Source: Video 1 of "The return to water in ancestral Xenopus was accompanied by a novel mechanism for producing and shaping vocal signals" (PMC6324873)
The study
The authors isolate the larynx of adult male Xenopus laevis, keep it air-filled and submerged in saline, stimulate both laryngeal nerves through suction electrodes, and film the tissue at high speed while recording sound, to test how sound pulses are made without vocal folds or air flow.

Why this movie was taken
It is the basic record of the paired arytenoid discs, cartilage discs inside the larynx on which the laryngeal muscles pull through tendons. Nerve stimulation is at 40 Hz. Top: back-lit greyscale view, larynx mounted dorsal side up; no fluorescence. Dark dots are carbon spheres placed as tracking marks, two on each arytenoid (large sphere about 80 µm). Bottom: received sound pressure in mPa (axis -20 to 20); the red area marks the sound belonging to the current frame. Filmed at 10,000 fps; playback slowed 40x and resampled. No clock, time axis values, scale bar or stimulus marker is visible in the frames supplied.

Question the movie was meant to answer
Do the arytenoid discs move during nerve stimulation, how, and how does any movement relate in time to the sound?

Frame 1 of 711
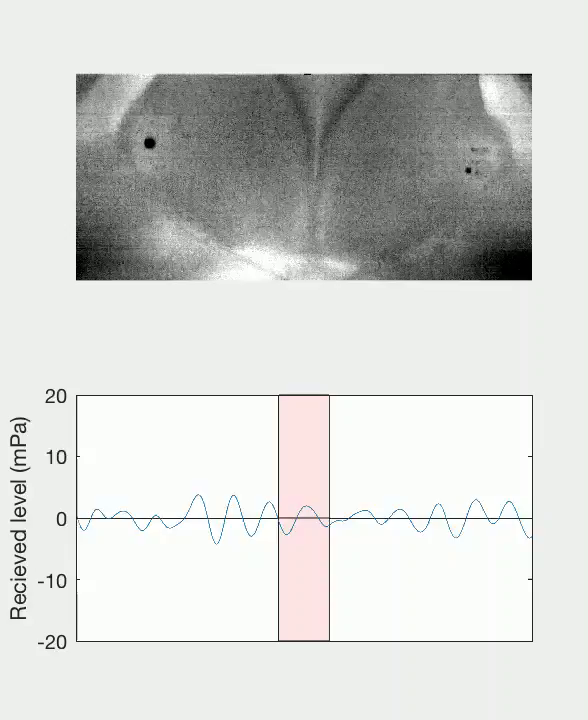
The paired arytenoid discs of this male *Xenopus laevis* larynx appear to be slightly parted. In transmitted light they form two broad grey fields that meet along the midline, their edges diverge into a V at one end, and a thin bright slit runs from the V partway along the seam, so light probably passes between the medial edges there. The carbon spheres ride on the cartilage: one is distinct near the lateral side of each disc, so displacement of the two sides can be followed separately.

In the living male, motor neurons in the hindbrain fire in rhythm through the laryngeal nerves. The fast-twitch laryngeal muscles flanking the larynx then contract together and pull the discs apart, and each contraction normally yields one click (PMC10238090). Here the electrodes replace the brain: at 40 Hz the muscles would be asked to twitch every 25 ms. With no vocal folds or air flow, the open question is how such a pull becomes sound. Earlier work proposed that sudden disc separation makes air implode into the gap; vibration of the discs or surrounding tissue is another possibility.

The pressure trace stays within about ±4 mPa with no sharp pulse, but it swings at a fairly regular period, more like the fading tail of an earlier click than random noise. A single frame cannot show which way the discs are moving or whether the muscles carry tension.

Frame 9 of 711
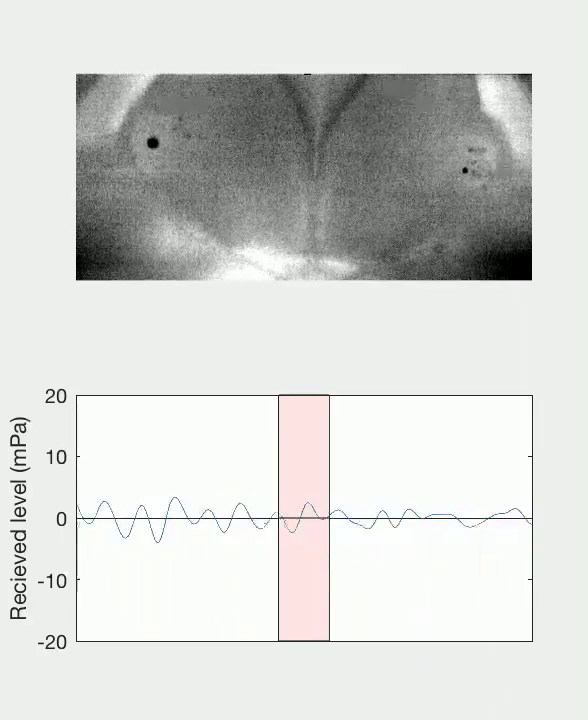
The arytenoid discs are closing, and they do so without making a pulse. The spheres on their lateral parts shift steadily toward the midline, in opposite directions and by similar amounts, so this is not drift of the whole larynx. Each sphere moves a little over a quarter of the larger one's diameter, or roughly 20 µm if that sphere is the 80 µm one. The thin slit between the medial edges fades at the same time, so the discs are coming together rather than only tilting.

Inward movement opposes the lateral pull expected from muscle shortening, so it is probably elastic recoil as the muscles and tendons relax after an earlier twitch. The slit that was open at the start and the regular, weak oscillation in the sound both fit a twitch just before the record begins, although no stimulus marker confirms it. The sound stays within about ±4 mPa, so slow, symmetrical closing alone seems insufficient to produce a detectable click here.

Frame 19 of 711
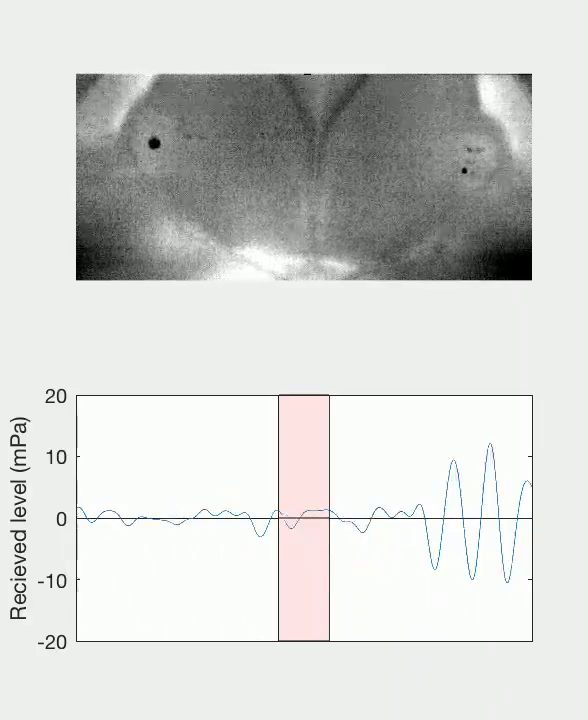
The arytenoid discs are close to the end of their inward drift and still silent. The last of the slit has gone, so the medial edges are in contact, yet the sphere on one disc creeps roughly 10 µm further toward the midline while its partner moves only about half as far. No clear outward pull is visible yet, which fits muscles and tendons nearing their relaxed length before the next twitch, although a new stimulus could already have been delivered.

The sound belonging to this moment remains at background level, about ±2 mPa. The large oscillation, reaching about 12 mPa, lies ahead of the marked window and begins roughly two movie frames from now, so this drift is not concurrent with it. The pulse will rise abruptly and swing at a nearly regular period, which suggests a structure ringing at its own frequency after a brief trigger rather than pressure following slow muscle shortening. What triggers it, perhaps sudden disc separation, has to be judged from disc motion at pulse onset.

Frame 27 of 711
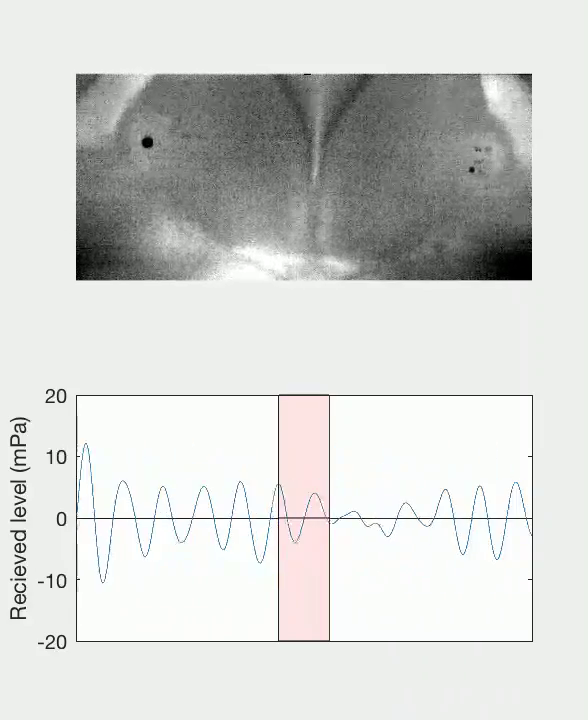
The laryngeal muscles now pull the arytenoid discs apart, and the click starts as this separation gets under way. The lateral spheres first edge outward while the seam is still closed, and the pressure breaks into its first large swing just then. By the next change in disc position, a bright slit has opened from the V-shaped end as sound peaks near 12 mPa. Each sphere finally lies roughly 50–55 µm further lateral if the larger one is 80 µm. The symmetry fits bilateral muscle shortening through the tendons, with the medial edges probably held together briefly and then letting go. The pale margins beside the rest of the seam spread apart in step with the slit, so the discs seem to part along their length rather than hinging about the far end.

The outward movement then slows and the slit persists while the oscillation falls to about 4 mPa. The onset of separation, rather than an open gap, therefore probably excites a resonant structure, though these frames cannot identify it or test air implosion. A weaker oscillation lies just ahead; its cause is unclear.

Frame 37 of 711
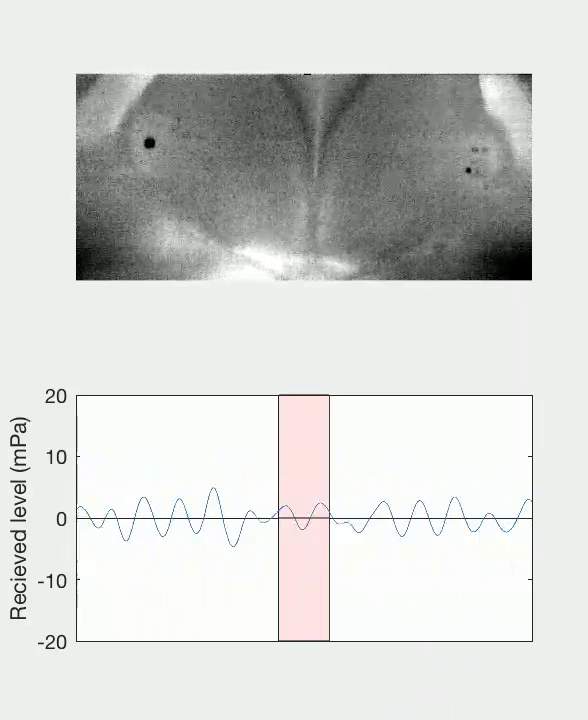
The laryngeal muscles are probably relaxing, and elastic recoil is bringing the arytenoid discs back together. The lateral spheres hold their outward positions briefly, then creep toward the midline by similar amounts, about 20 µm each if the larger sphere is 80 µm. This is much slower than the separation and recovers less than half of it. The slit narrows but has not clearly closed. The inward direction and the timing after an opening support the earlier reading that the movie began during recovery from a previous twitch.

The weaker oscillation, reaching about 6 to 7 mPa, passes with no second separation, and a smaller swell of about 5 mPa follows during the slow return. Neither has a matching jolt of the discs, so both are probably remnants of the same click: echoes within the tank, or beating between two resonant frequencies. Vibration too small to see here remains possible. By the end, sound has fallen to about ±2 mPa while the discs are still moving inward, so slow closing seems to make no pulse of its own.

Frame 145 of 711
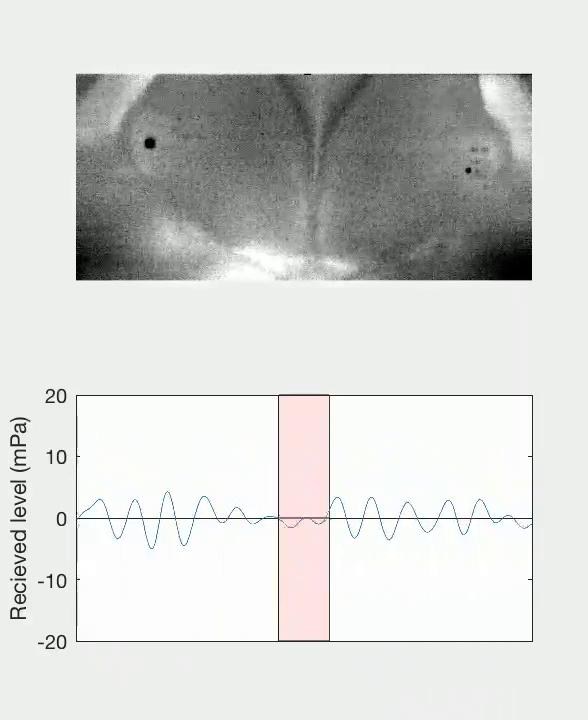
The larynx is repeating the same twitch–click–recoil cycle without visible fatigue. The repeat takes about 36 movie frames, so roughly three cycles have passed. The lateral spheres and narrow slit again show partial recoil, as they did at frame 37. In the latest cycle the discs closed fully before the next pull, so the fast-twitch muscles apparently relax between 40 Hz stimuli rather than fusing into sustained contraction.

The click again begins as the discs start to part: the seam is closed just before the pulse and open just after its peak of about 13–14 mPa. The slit then widens further while sound fades, strengthening the link to separation onset rather than maximum opening. If one cycle is 25 ms, the ringing is near 2 kHz, far faster than the muscle twitch, as expected of a resonator.

The smaller swells recur at similar delays, supporting their origin in the click. Sound nearly vanishes before each new pull, so little of one click carries into the next.

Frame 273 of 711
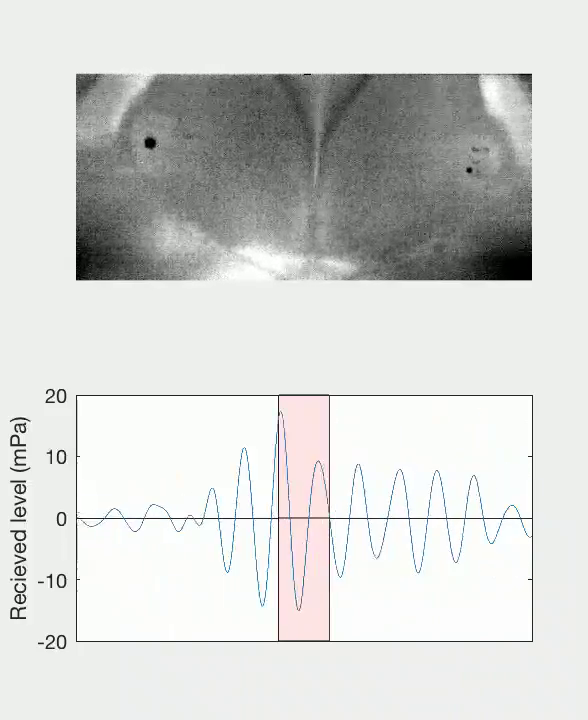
The laryngeal muscles still follow every stimulus about three and a half cycles later, and the clicks have become louder. Peak pressure was about 12 mPa early on and 13–14 mPa by the last note; it is now roughly 14–15 and then 17 mPa in two successive clicks. The discs also part slightly further than at first: one lateral sphere's travel has grown from about 56 to 63 µm and the other's from 50 to 52 µm, and more light comes through the slit at full opening. Stronger twitches therefore probably contribute to the gain, though more abrupt separation cannot be excluded at this frame spacing. In other work, male laryngeal nerve–muscle synapses facilitate during repeated firing, recruiting more fibres; that is a plausible cause here, but untested.

The discs make most of their opening in about 4 ms if a cycle is 25 ms, then recoil over roughly 10–15 ms. The seam closes almost silently, while each click starts near the beginning of opening and has already peaked before the gap is widest. Recoil thus seems to reset the discs in contact, ready for the next pull.

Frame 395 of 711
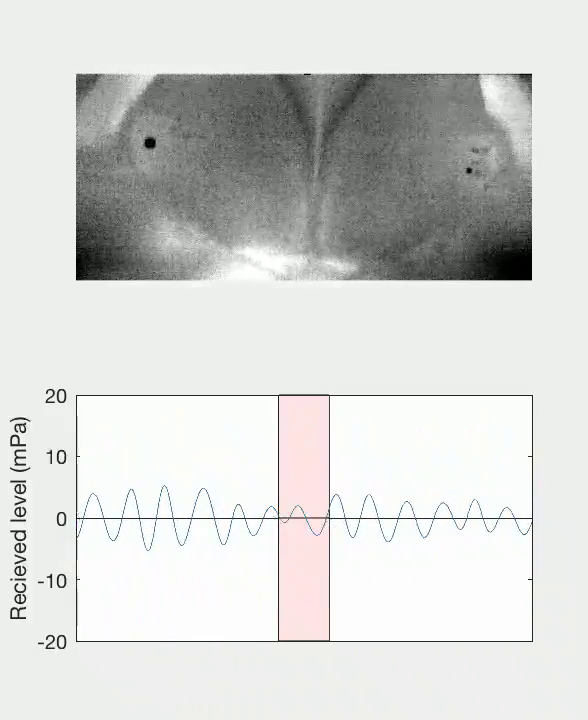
The laryngeal muscles still answer each stimulus with a full twitch and complete relaxation about three and a half cycles later, and the discs' travel has, if anything, grown. The lateral spheres now move roughly 53 and 63 µm if the larger one is 80 µm, against about 50 and 56 µm in the first cycle. The spheres return to almost the same medial position, and the seam stays closed for several milliseconds before the next pull, so no lasting contraction has built up.

The 17 mPa peak was not sustained: the clicks since then reach about 14–15 mPa. They are still louder than the first ones at 12–13 mPa, so gradual strengthening with cycle-to-cycle scatter fits better than either steady growth or fatigue. Synaptic facilitation remains a plausible but untested reason.

The seam is closed just before the click and already open just after its peak. Near the widest opening the sound is almost silent, then a swell of about 7 mPa and progressively smaller ones follow without another separation. That order again favours opening as the trigger, with later swells probably echoes or beating. Reclosure again adds no distinct pulse.

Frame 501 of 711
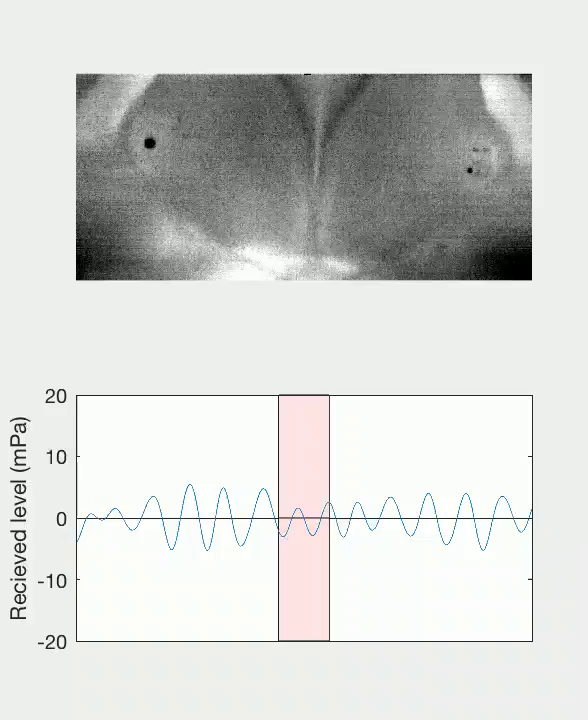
The laryngeal muscles are still giving one complete twitch per stimulus almost three cycles later, and the clicks are climbing again. Three successive clicks peak at about 16, 16.4 and 16.7 mPa, the strongest run so far and well above the 12–13 mPa of the first cycles. The lateral spheres travel roughly 52 µm on one side and 63–68 µm on the other and return to the same closed position, so opening has grown along with loudness, mostly in one disc. That fits progressively stronger twitches, perhaps through facilitation, rather than fatigue; the cause is a guess.

The seam is closed and nearly silent before the pull. At peak pressure the slit is open but the spheres have covered only about half their outward travel; the gap then widens as sound dips. This again points to early separation as the trigger, while reclosure stays without a click.

If a cycle is 25 ms, the 7 mPa swell trails the peak by about 5 ms, implying roughly 8 m of water travel. A single echo in a small tank is therefore unlikely; beating between nearby resonances or repeated reverberation fits better.

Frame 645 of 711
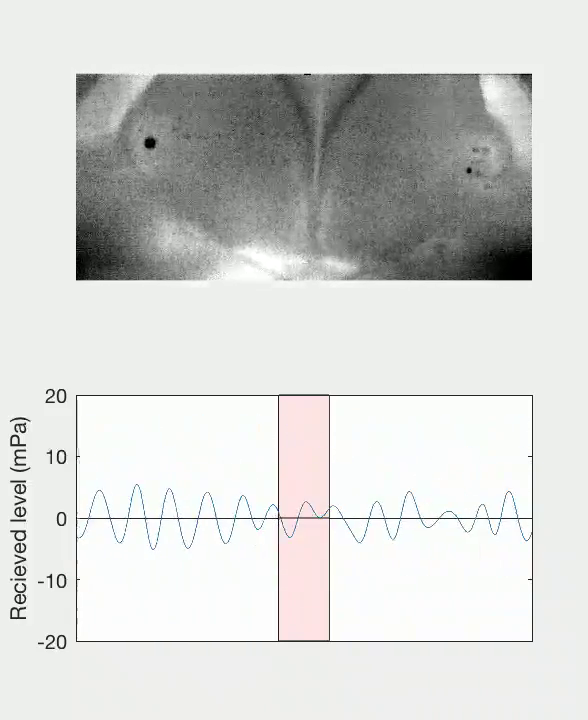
The larynx is in nearly the same mechanical state four cycles later: each twitch still parts the arytenoid discs and recoil still brings them back together. At the matching point of recoil, the lateral spheres and narrowing slit have returned to almost the same positions. Travel is roughly 52–54 µm on one side and 64–66 µm on the other, and click peaks of about 15–17 mPa stay near the level of the preceding cycles. The earlier growth in opening and loudness has therefore levelled off, as facilitation reaching its ceiling might do, and there is no fatigue.

The discs lie closed and nearly silent just before the click. Just after its peak they have covered about two-thirds of their outward travel, again placing the trigger early in separation.

An 8 mPa swell passes at the widest opening without another separation, so the swells do not follow the size of the gap. The pulses of many male *Xenopus* calls carry two dominant frequencies (PMC4682732), and two such frequencies could beat as a resonator rings down. The first swell follows the peak sooner than the later swells follow one another, so reverberation may still contribute. The discs again close without a click.

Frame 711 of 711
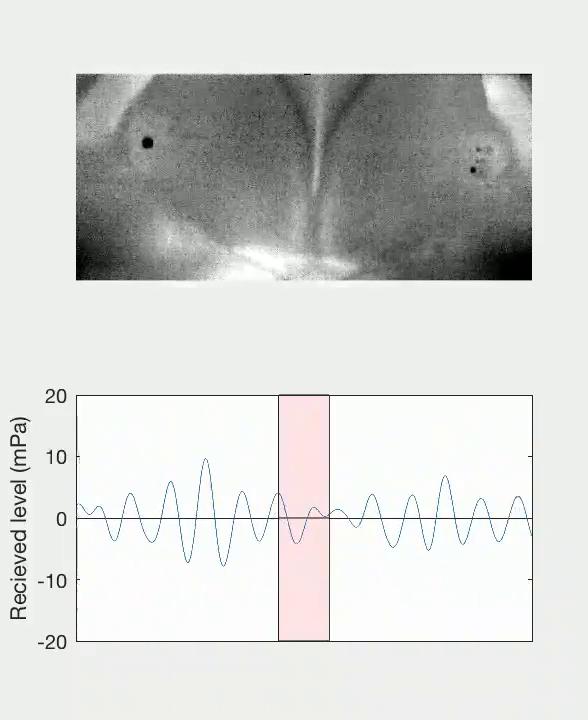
The larynx clicks twice more and stops the record with the discs still parted, at almost the same point as one cycle before. After each opening, elastic recoil brings the arytenoid discs together and they stay closed for several milliseconds, with sound under about 4 mPa and no click. The muscles then pull again. At each 17 mPa peak the slit is open, but the spheres have covered just under half of their travel, now about 55 and 66 µm; they approach full separation as sound dips.

In the last cycle two swells of about 10 mPa follow, without another separation, and the trace shows one near 7 mPa just beyond the final view of the discs. The last ones are almost evenly spaced at about 3.3 ms, which favours beating near 300 Hz, though reverberation remains possible.

Across the movie, each click accompanies early disc separation, never closure, so separation probably excites a resonator ringing near 2 kHz. Opening and loudness rise together over the train and then level off. Which structure rings, and whether air implosion or cavitation contributes, cannot be settled here.

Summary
Each laryngeal nerve volley apparently makes the laryngeal muscles twitch, pull the arytenoid discs apart through their tendons, and relax so that elastic recoil closes them. The movie starts during recoil from an earlier twitch, with the slit between the discs still partly open (frames 1–19). The first visible separation comes near frame 22 and the last near frame 700. There are 20 openings, one every 36 frames or so. If that interval is the 25 ms stimulus period, one frame is about 0.7 ms and the record lasts about 0.5 s.

Each cycle is a sawtooth: most of the opening takes about 4 ms, recoil takes 10–15 ms, then the seam stays closed for several milliseconds. The lateral spheres travel about 50 and 56 µm in the first cycle and 55 and 66 µm near the end. A click rings near 2 kHz during early separation and fades through weaker swells; its peak grows from about 12 to about 17 mPa. Twitches never fuse or fail. Travel and loudness both rise over the train and then level off, the opposite of fatigue. Early separation probably excites a resonator that this movie does not identify.

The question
Yes, the discs move. They part laterally and nearly symmetrically, once per cycle, then recoil to contact (frames 19, 27 and 37, and every later cycle). One click accompanies each opening. The lateral parts begin to move about 1 ms before the click; the seam opens as the click starts, to within about a frame, and sound peaks when the spheres have covered about half of their travel. Closure makes no click.

The movie answers whether and how clearly, and timing clearly to within about a millisecond. It only partly settles the exact order, because resampled playback blurs sub-millisecond events. With no stimulus marker, nerve-to-click delay is unknown. Cause, implosion and cavitation remain untested.

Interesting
1. The bright slit appears only from the V-shaped end partway along the seam, but the pale margins beside the rest of the seam spread apart with the same time course. The discs therefore probably part along their length, with tissue or overlap blocking light further from the V, rather than hinging open. Confidence is moderate, since the margins are diffuse. Full-rate imaging with several markers along each medial edge would test it.

2. Disc travel and click strength grow together through the train (travel by roughly 10 to 20 percent, peak-to-peak sound by about 40 percent) and level off in the last third or so, with single clicks scattering around the trend. Facilitation at the nerve–muscle synapses, recruiting more fibres, is a likely cause, but potentiation within the muscle or changing adhesion at the seam could contribute. Confidence is high for the trend and low for the cause. Muscle recordings during the same train would test recruitment, and opening velocity at full frame rate could be compared with loudness.

3. The ringing returns in swells without another opening, reaching about 10 mPa, at nearly the same delays in every cycle. After the first, they come about every 3.3 ms, and the sound has two peaks near 1.8 and 2.1 kHz, whose difference would beat at about that interval. Two dominant frequencies are known from male *Xenopus* call pulses (PMC4682732). Confidence is moderate that two frequencies beat, and low that both come from the larynx, since tank resonance could supply one. Moving the hydrophone or changing the tank would shift a tank resonance but not a laryngeal one, while laser vibrometry could locate the vibrating tissue.

